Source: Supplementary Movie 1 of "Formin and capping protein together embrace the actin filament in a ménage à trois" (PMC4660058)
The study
The authors use purified proteins in a microfluidic flow chamber to follow single actin filaments, and ask how the formin mDia1 and capping protein (CP), two proteins that act at the filament's barbed end, influence each other there.

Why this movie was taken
It is the single-molecule imaging part of the work and accompanies a kymograph in Figure 1. There are no cells. Filaments grow from spectrin-actin seeds fixed to the coverslip, with the barbed end free in the flow. Actin is shown in red and fluorescently labelled mDia1 (FH1-FH2-DAD fragment) in green; CP and profilin are not seen. Only about 5% of formin molecules carry label. The solution is switched during the experiment between profilin-actin, labelled formin (20 nM, 10 s) and CP with profilin-actin. Free formin and its non-specific sticking to the surface can raise the green background. One narrow field, two colours merged. Frame interval and scale are not stated.

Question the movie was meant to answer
Where is the labelled formin relative to the filament over time, and how does filament length change as the solution is switched?

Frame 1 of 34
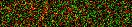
Single actin filaments here grow from spectrin-actin seeds fixed to the glass; each seed holds the pointed end, so the barbed end is the only free growing end and trails downstream in the flow. Profilin-actin adds subunits there. A dimeric mDia1 FH1-FH2 fragment can encircle that end: the FH2 ring steps onto each new subunit and stays processively bound, while the flexible FH1 arms capture profilin-actin and deliver it, which in other work speeds elongation several-fold. Capping protein binds the same end and blocks subunit addition. The two were classically considered mutually exclusive, and switching solutions on one filament tests whether the arrival of CP evicts formin, is refused by it, or shares the end with it. Growth reports whether the end is open, and labelled mDia1 reports whether formin is there.

At this moment no filament or end-bound formin can be identified. Actin signal is slightly denser in scattered patches in one part of the field, possibly a seed or short filament, but it forms no continuous line, and mDia1-channel specks are spread everywhere without a persistent spot. The filament is probably still too short or dim to rise above noise. Since only about 5% of formins are labelled, a missing spot would not prove a formin-free end.

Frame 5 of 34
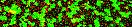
Labelled mDia1 has now probably reached the chamber. The formin signal stays low and speckled at first, then jumps abruptly everywhere at the latest frame, as expected when 20 nM formin washes in: molecules diffuse near the glass and some stick to it. A rise this sudden and this widespread reports the solution switch, not formin binding to a filament.

Just before the switch, actin gathers into a small patch near one end of the field and stays in place over successive frames. This is probably a short filament extending from its seed by profilin-actin addition at a free barbed end, although no clear elongation can be measured yet. It is a better candidate than the scattered patches noted earlier.

Formin signal now overlaps this patch, so mDia1 could be loading onto the barbed end. With similar clusters all over the field, chance overlap is just as likely. The test is whether one spot remains, and moves with the growing tip, once free formin is washed away.

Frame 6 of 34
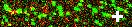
Free mDia1 appears to be thinning out around the filament: formin clusters are fewer and smaller than one frame ago, though many remain. This probably marks the end of the 10 s formin pulse, as flow clears the solution and weakly stuck molecules leave the glass. One frame's drop could still be fluctuation, so the washout needs confirming.

With less overlap, the actin patch noted earlier reads as a short segment in the same place, which supports a seed-anchored filament. A compact mDia1 spot sits against its inner end, where a formin dimer riding the barbed end would be expected if growth runs into the field. Another cluster lies near the opposite end, and similar ones lie far from any actin, so the match may still be chance. No elongation is measurable over this single step. The white cross is an added mark, probably flagging a solution change, and nothing yet shows CP acting.

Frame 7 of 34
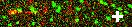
The filament has probably elongated, with an open barbed end still taking up profilin-actin. The seed-anchored actin segment is stronger, and a second stretch of actin now lies in line with it, farther into the field. The two are not yet joined by a clear continuous line, so a single filament is likely rather than certain.

A cluster of mDia1 signal sits at the far end of this new stretch, as expected if a labelled formin dimer rides the growing tip and feeds it through FH1. The mDia1 spot I favoured last time has stayed next to the original segment while actin now appears beyond it, so it is more likely stuck to the glass than on the barbed end.

Formin clusters thin out further across the field, including well away from actin, which strengthens the washout reading: weakly adsorbed molecules are leaving. Many remain, so tip binding still needs a spot that advances with the actin. Nothing here reports CP.

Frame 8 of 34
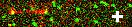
The filament is elongating, and its barbed end now probably carries a labelled mDia1 dimer. Actin runs from the seed as a nearly continuous line, with one faint gap, and the filament is rather more than a third longer than one frame ago. This makes the single-filament reading much stronger. The exact gain is uncertain because a faint actin patch already lay near the new tip position.

An mDia1 spot sits right at the new tip, while the cluster at the previous tip has largely faded. That is what a processive FH2 ring would do, stepping onto each added subunit while FH1 delivers profilin-actin. One step cannot exclude one molecule leaving and another sticking nearby by chance.

The spot beside the original segment has gone, which fits weak adsorption to glass, and clusters elsewhere keep thinning as free formin clears. With the end still adding subunits, there is no sign of a CP block.

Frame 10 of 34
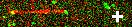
The barbed end is now most likely carrying a processive mDia1 dimer, and the filament keeps growing fast. The labelled spot advances in two successive steps of similar size, each time staying at the leading end, while actin fills in the stretch it has just passed. The filament becomes about half as long again. A chance series of sticking events on the glass would hardly follow the tip this way, so this greatly strengthens the processive reading from frame 8.

The FH2 ring probably steps with each added subunit while FH1 supplies profilin-actin. Elongation was barely detectable before the formin pulse, which fits formin acceleration, though no rate can be calibrated here. The small gap in the actin line is probably weak signal rather than a break, since the downstream part stays aligned under flow.

Free formin clears further, and the clusters that remain, including one at the seed, do not travel with the tip and are probably adsorbed. Steady growth gives no sign of CP blocking the end.

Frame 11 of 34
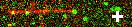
The labelled mDia1 dimer is still riding the barbed end, and the filament keeps elongating at about the same pace. Actin extends roughly a seventh beyond its previous length, and the formin spot advances with it, again sitting just past the last visible actin. This third consecutive step, similar in size to the two before, makes processive FH2 movement with profilin-actin addition the best reading by far.

The weak gap in the actin line stays at the same distance from the seed while the tip moves on. Existing subunits therefore stay put and new ones join only at the distal end, as expected for a pointed end held by the seed.

The cluster at the seed persists, and a new spot beside the older filament is probably adsorbed or passing formin. Clusters well beyond the tip also rearrange without any attached actin, so they say nothing about this end. CP has produced no detectable arrest.

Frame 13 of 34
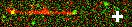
The barbed end has abruptly stopped adding subunits while its labelled mDia1 dimer stays on. After three steady steps, the filament tip holds the same position through two intervals, when the earlier pace would have made it more than a quarter longer. The mDia1 spot remains at the end of the actin throughout, neither leaving nor running ahead.

CP has probably arrived and bound this end. If so, it blocked profilin-actin addition without immediately evicting formin, which argues against strict mutual exclusion and suggests that both briefly share the barbed end. CP is unlabelled, so this is an inference. A formin-bound tip caught on the glass, or a pause in the actin supply, could also stall growth; resumed growth or loss of the spot would help decide.

Several formin clusters beside and beyond the filament have cleared, including the one on its older part, supporting weak adsorption. The tip spot outlasts them, as expected for specific binding.

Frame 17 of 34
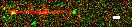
The barbed end remains arrested with its labelled mDia1 dimer still in place, so the stall is sustained rather than a momentary pause. Over four more intervals neither the actin tip nor the formin spot advances, although the earlier pace would have added about half the filament's length again. Weak actin near the tip comes and goes without net shortening.

This favours an end on which CP blocks subunit addition while the FH2 dimer holds on, a shared state that lasts longer than the "briefly" I suggested. CP is invisible, however, and a tip stuck to the glass would look the same. Persistence alone is weak evidence too, because a formin cluster beside the filament and the one at the seed also remain; the tip spot's earlier travel is what identifies it.

The added cross has just become a minus, possibly marking CP removal. If so, the cross began before growth stopped, and the formin-bound end kept elongating in CP for several frames before capture.

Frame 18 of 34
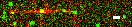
The barbed end is still arrested with mDia1 on it, while new formin signal appears around it. The tip spot is within its own width of where it was and actin still ends there, so there is no measurable growth or shortening in the first interval after the mark changed. If CP has left the solution, bound CP has not yet freed the end, or growth has resumed too little to see.

Several compact mDia1 clusters appear at once, beside the seed, along the filament and well away from any actin. This scatter points to labelled formin reaching the glass again with the solution switch, probably a second pulse or carry-over. The two new spots on the filament's length are therefore more likely adsorbed formin than barbed-end binding.

The minus may thus mark a change other than CP removal alone. Fresh formin also weakens the tip test, since a new molecule could overlap the old spot; renewed joint movement would be more decisive.

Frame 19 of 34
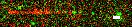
The barbed end remains arrested with its labelled mDia1 dimer in place. The tip spot stays within its own width and actin still reaches it, though patchily, so neither growth nor shortening is measurable two intervals after the mark changed. If the minus does mean CP removal, capping is outlasting free CP, as expected from a slowly dissociating complex, but a tip stuck to the glass remains possible.

The two formin spots on the filament's length and the newcomers beside the seed have vanished within one interval, so they were brief contacts rather than stable binding. The older formin cluster on the seed itself, in place since before growth stopped, also drops out now; it was a long-lived adsorbed molecule that has either let go or bleached. The tip spot outlasts them all. One cluster beside the filament also persists, so endurance alone is still not proof.

New formin clusters lie beyond the tip, with no actin leading to them, and are probably adsorbed or passing molecules. Formin signal does not build up overall, which weakens my suggestion of a second pulse in favour of carry-over or sporadic sticking of residual formin.

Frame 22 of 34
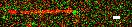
The barbed end is still arrested, with labelled mDia1 holding on through three more intervals. The tip spot stays within its own width, and the actin between seed and tip now reads as a nearly continuous line ending right beside it. This is probably clearer signal over the same length rather than growth, because neither end has moved. At the earlier pace, the five intervals since the mark changed would have lengthened the filament by more than half.

If the minus means CP removal, CP is dissociating slowly from the shared end, and neither partner has yet been seen to leave. A tip stuck to the glass still cannot be excluded.

The formin clusters beyond the tip shift or disappear within one or two intervals and are gone now, as expected for passing or weakly adsorbed molecules. Their loss, with no general rise in formin signal, further weakens the second-pulse idea and makes replacement of the tip dimer by fresh formin less likely.

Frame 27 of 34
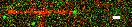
The barbed end stays arrested with its labelled mDia1 dimer aboard for five more intervals, so the probable shared formin–CP state is long-lived. The formin spot keeps its position just past the last actin, and the filament neither lengthens nor shortens. Weak stretches come and go along it within single frames, which is actin signal noise rather than severing. If the minus marks CP removal, it is now ten intervals old, and growth at the earlier pace would have more than doubled the filament. CP would then be leaving this end slowly, with formin neither displaced by it nor able to restart elongation while it remains.

Two formin clusters beside the filament, one near the seed, also persist, while others come and go within a frame. Some adsorbed formin is therefore as durable as the tip spot, so a tip caught on the glass remains possible. Renewed movement of spot and actin together, or loss of the spot alone, would separate these readings.

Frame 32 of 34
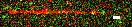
The barbed end has resumed growing, most likely because CP finally let go while mDia1 stayed on. The formin spot holds still for one more interval, edges forward by about a fifth of a step in the next, then advances with the actin in three similar steps, leaving the filament roughly two-fifths longer. The pace matches that before arrest. The small first advance is what a restart at full speed late in that interval would give, so no slow phase is needed. A bare end would be expected to grow several-fold more slowly, as this filament seemed to before the formin pulse, so the FH2 dimer probably remained engaged throughout, with FH1 ready to feed profilin-actin.

This strongly supports a shared end on which CP pauses formin without evicting it, and CP leaving first. Release came about twelve intervals after the mark changed, fitting slow CP dissociation. A tip merely stuck to the glass is now less likely: an end still adding subunits while pinned should have bowed the filament, and no bowing appears.

Tip tracking is less clean in the second step, because formin signal already lay ahead, where the tip then arrived. That signal stays behind as the tip moves on, so it is adsorbed to the glass rather than carried by the filament end; the latest tip spot is dim.

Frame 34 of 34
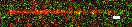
The barbed end keeps elongating with labelled mDia1 still aboard, so the restart is sustained. Over two more intervals the filament gains roughly a fifth of its length, in steps close to those before arrest. The formin spot, which I called dim, becomes compact at the actin tip in the first step and leaves its previous position. In the second step a weaker formin signal lies ahead of sparse actin, so that last position is less certain.

The adsorbed formin spot that the tip overran earlier stays exactly where it was, now well behind the growing end. It was there before the actin arrived, so the dimer did not shed it, and its immobility removes most of the earlier ambiguity about the tip. Another formin spot appears on the older part of the filament in the last frame; a single sighting cannot tell sticking from passing.

The simplest reading of the whole sequence is fast formin-assisted growth, a long pause in a shared mDia1–CP end, then CP departure with formin ready to resume. CP itself is never seen, and this is one filament, so it is consistent with this order but cannot say how often CP leaves first.

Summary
The coverslip seed holds the filament's pointed end, so it lengthens by profilin-actin addition at its free barbed end. An FH2 dimer of mDia1 can encircle that end and step with each new subunit, while FH1 delivers profilin-actin. CP binds the same end and blocks addition. The frame interval is not stated, so times are frame numbers.

No filament is distinguishable at frame 1. Formin signal floods the field by frame 5, then clears. From about frame 8 to 11, a labelled mDia1 spot rides the growing tip in similar steps. Growth stops at frame 11 and stays stopped until about 29, with mDia1 still at the end, probably because CP has joined it. The added cross, first seen at frame 6, becomes a minus at 17, probably marking CP addition and removal. A small advance by frame 29 opens the restart, and from 30 to 34 the filament regrows at its earlier pace with formin aboard, ending roughly 70% longer than when arrested.

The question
Labelled mDia1 sits at the distal, barbed end throughout the interpretable sequence. It advances with the tip (frames 8–11), stays there during the arrest (11–28), and moves on with regrowth (29–34, though its position is uncertain at 34). Filament length rises quickly, holds constant without shortening, then rises again.

The movie answers clearly where formin is and how length changes, but only partly why. CP is invisible and the marks are unexplained, so a shared mDia1–CP end, with CP leaving first, is a strong inference. Work with both proteins labelled saw such a shared, arrested end directly (PMC4660045, PMC10326068). Renewed joint movement makes a tip stuck to the glass unlikely. A paused actin supply needs neighbouring filaments as controls. One filament gives no frequencies; in those two studies CP left first in 30% and 42% of complexes.

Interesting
1. Growth continued for about five intervals after the cross appeared. Formin may delay CP capture: elsewhere CP bound mDia1-occupied ends more than 20-fold more slowly than bare ends (PMC4660045). I am moderately unsure here, since solution arrival may lag the mark. Varying CP concentration and comparing arrest delays on bare and formin-bound ends in this chamber would test it.

2. Growth restarted at its earlier pace, with no resolvable slow phase. FH2 may stay in a nearly step-ready position beside CP, so that no reloading is needed. Elsewhere growth usually resumed immediately after labelled CP left, in 24 of 36 cases (PMC4660045). I am fairly confident of the restart, less so of the mechanism. Faster imaging of labelled CP could time its loss against the first step; structures of the shared end could show FH2's position.

3. A formin spot lay in the filament's path before the tip reached it, and stayed put after the tip passed. This points to formin stuck to the glass rather than shed from the end, although mDia1 displaced by CP can slide along filaments in other work (PMC4660045). Confidence is fairly high that it was adsorbed first; whether the filament later touches it is unknown. Swinging the filament by changing flow direction would show whether the spot moves with it; better surface passivation would reduce adsorption.

